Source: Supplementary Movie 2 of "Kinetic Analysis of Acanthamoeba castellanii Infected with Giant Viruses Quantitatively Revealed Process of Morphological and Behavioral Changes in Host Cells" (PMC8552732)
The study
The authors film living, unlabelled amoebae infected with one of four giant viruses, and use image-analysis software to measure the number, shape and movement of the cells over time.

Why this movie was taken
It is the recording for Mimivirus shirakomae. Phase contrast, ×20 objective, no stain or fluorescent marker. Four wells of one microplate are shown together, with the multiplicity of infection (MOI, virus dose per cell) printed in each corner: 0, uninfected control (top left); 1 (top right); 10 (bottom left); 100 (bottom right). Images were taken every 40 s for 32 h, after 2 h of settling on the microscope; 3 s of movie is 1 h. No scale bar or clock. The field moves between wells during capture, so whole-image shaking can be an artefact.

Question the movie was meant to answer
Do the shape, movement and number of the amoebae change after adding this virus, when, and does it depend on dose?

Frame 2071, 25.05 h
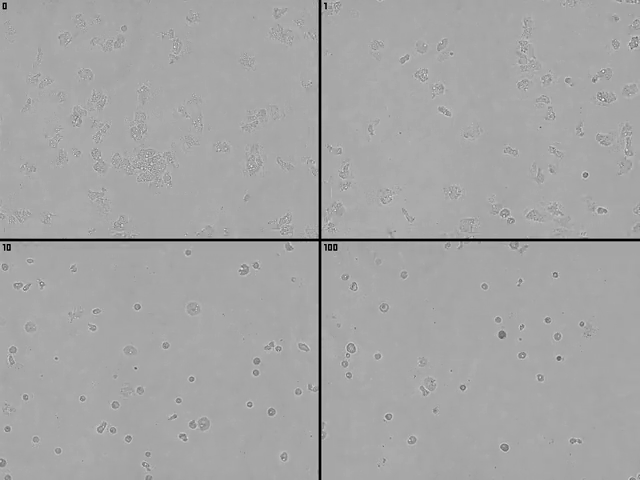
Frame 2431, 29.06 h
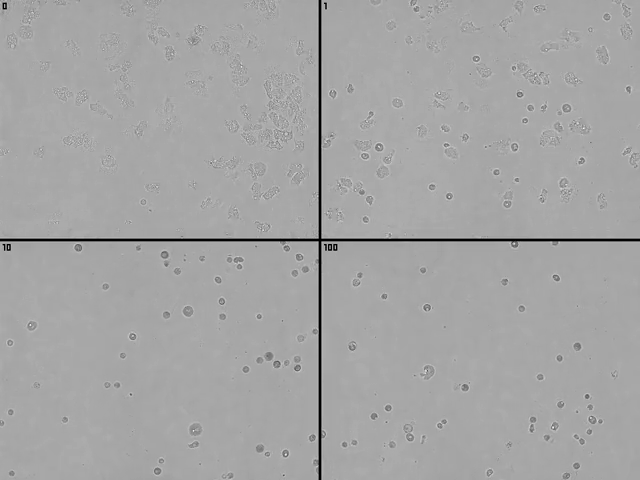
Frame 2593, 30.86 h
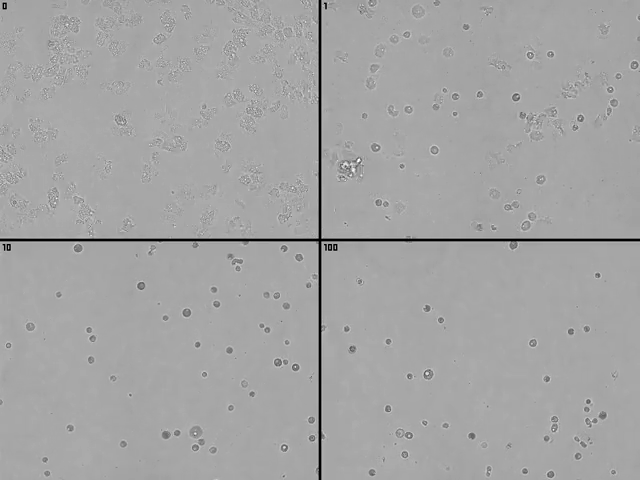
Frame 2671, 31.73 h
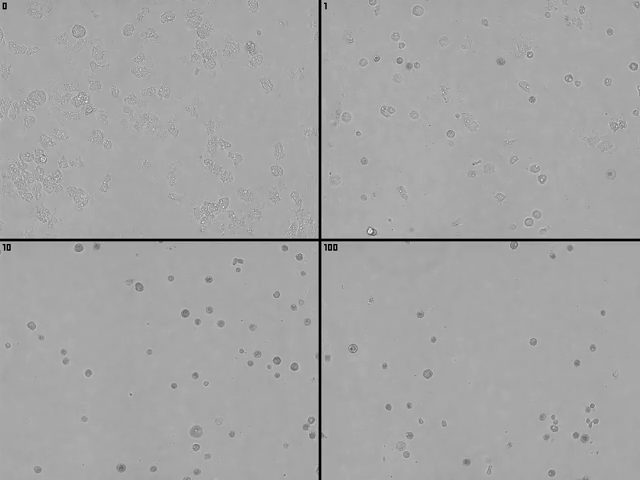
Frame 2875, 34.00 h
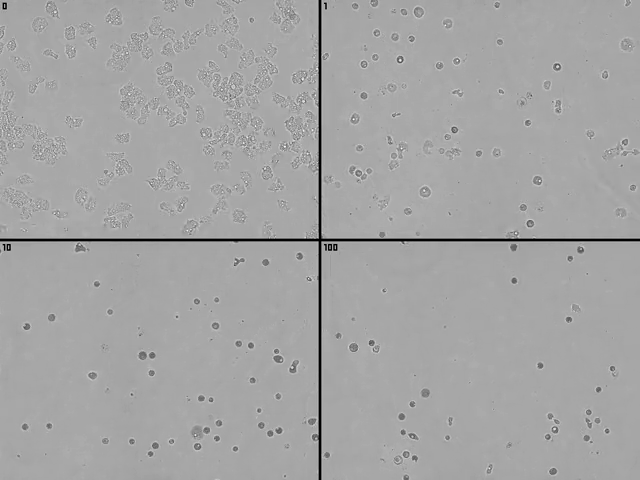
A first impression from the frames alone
Almost the whole MOI 1 population collapses, although no lysis there was noted that could supply a second wave. Frames: round cells rise from few at about 26 h to a clear majority by 30.9 h, with only scattered ragged cells at 34 h. No burst was noted in this well. Known: random delivery at MOI 1 leaves about 37% of cells without a particle, and the host divisions seen there would dilute it further. Inference: one round of infection should leave more survivors. Possible reasons are a higher effective dose, continued late grazing of unbound virus, release without visible bursting, early bursts outside the field, or a soluble signal that makes uninfected cells round or encyst. The lag of 4 to 5 h behind MOI 10 looks short for a complete second cycle.

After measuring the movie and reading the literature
Lowest virus dose still rounds most amoebae
In the one field filmed at about one virus per amoeba, roughly 46 of 60 cells are round by 34 h, about five hours later than at higher doses; a real dose slightly above the nominal one plus slower rounding at low dose would account for this, but neither cause was tested.

Three tests that would settle the cause cannot be run on this film: washing off virus, measuring the true dose, and marking infected cells. What follows is seen in one field; its cause is inferred.

At one virus per cell, chance delivery should spare about a third of the amoebae, which should keep dividing. A ring-template count, checked against visible cells, shows the MOI 1 well at 1-6 round bodies per field to 24 h, then climbing to 41 at 33 h; the control stays at 1-9. The midpoint is 28.3 h, about 5 h after MOI 10 and MOI 100. The collapse is less complete than claimed. At 30.7 h about 33 cells are round against 20 or more ragged, and at 34 h about 13-15 of about 60 remain ragged, many moving.

Still, fewer survive than expected. With growth included, instant delivery at dose one predicts 50% unrounded at the end, against 22-25% seen. I first blamed continued uptake of free virus. A further comparison went against that: slow uptake leaves 47-75% unrounded and fits worse (SSE 1,420-2,047) than a real dose of about 1.5-2 with rounding about 5 h later at low dose (about 800), which predicts 19-32%. That delay is a free parameter, so its timing fit is partly built in, and equal midpoints at MOI 10 and 100 require the effect to saturate. A dose error of this size is unsurprising from a 4-day endpoint titration.

A second cycle is unlikely. Even the fastest wells need about 23 h to round, so cells rounding at 28 h were probably infected by about 5 h. No clear burst was seen in 18 displayed endings of MOI 1 round tracks before 27 h, though I had no known burst for comparison. Later losses are ambiguous because bodies drift, and granular patches at 34 h may be remains. Cell loss in clusters at 29-31 h, or a signal that rounds uninfected cells, is not excluded.

The paper already plots this collapse in Fig. 8 and its size and motility changes in Figs 2-3. It argues 'faster than expected' only for kyotovirus. Its 'fixed onset' statement for mimivirus sits uneasily with the later start counted here. The nearest independent paper, PMC11285858, reports all A. castellanii rounded by 24 h after APMV at MOI 1, against 18 h at MOI 10, with lysis completed only at 72 h. Late but near-complete rounding before general lysis at nominal MOI 1 is ordinary; only the numbers for this virus are added here.

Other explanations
Continued uptake of unbound virus as main cause (12%): beats instant delivery with one common latency (1,420-2,047 v 3,059-3,176), but loses to low-dose delay (797-956) and leaves 47-75% unrounded, against 22-25% seen. It may contribute, since no wash is described. Higher dose alone (5%): dose 1.5-2 gives 18-31% unrounded, matching survivors, but misses the 5 h delay (SSE over 3,000). Soluble signal or encystment of uninfected cells (8%): could remove the excess survivors at nominal dose; no infection marker, so untested; no positive evidence, and the authors raise it only for kyotovirus. Second cycle from early bursts (3%): with at least 23 h from entry to rounding (the fastest wells), cells round at 28 h entered by about 5 h, before any release was seen; this supports the reader's doubt but is inference. Loss of attached ragged cells or sampling (7%): clusters form and leave at about 29-31 h, which could lower the survivor count; but round bodies themselves rise from about 4 to 41. Focus or shaking artefact (under 1%): median shifts in MOI 1 after 26 h are 0.1-0.4 px and control does not round. Other or mixed: about 4%.

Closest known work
PMC8552732 (opened): same movie, already plots the late MOI 1 collapse. PMC11285858 (opened): nearest independent result; APMV, tupanvirus and M4 in A. castellanii by time lapse at MOI 1 and 10. APMV 50% rounding 12.35 h (MOI 1) v 9.16 h (MOI 10), 100% at 24 v 18 h; lysis from about 20-22 h and complete at 72 v 44 h. Same: full rounding at nominal MOI 1, hours late, before general lysis. Differs: other viruses, 28 C, more cells, shorter latency; M4 shows under 1 h of delay. PMC10100661 (passages opened): same group and virus, no low-dose question. Left as new: only the survivor arithmetic and midpoints for this virus, not a new phenomenon. Searches found no direct report of a rounding signal in giant-virus-infected Acanthamoeba; absence in ten or fewer searches is weak.

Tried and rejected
Slow uptake as the main cause, my first choice, was rejected after the added comparison: it over-predicts unrounded cells at every dose tried; the earlier run showed the same shortfall. Texture segmentation merged neighbours and halos; the four-movie version returned nothing. Frame correlation gives the same ordering (static round bodies at MOI 1 from about 0.5 to 17 per field) but under-counts twitching, drifting cells. A relative-threshold motion index failed its own check, rating rounded wells as no less active than control, and the script also stopped on a missing frame. Lysis by track loss was inconclusive. Ragged-area midpoints for MOI 1 and 100 were poorly constrained.

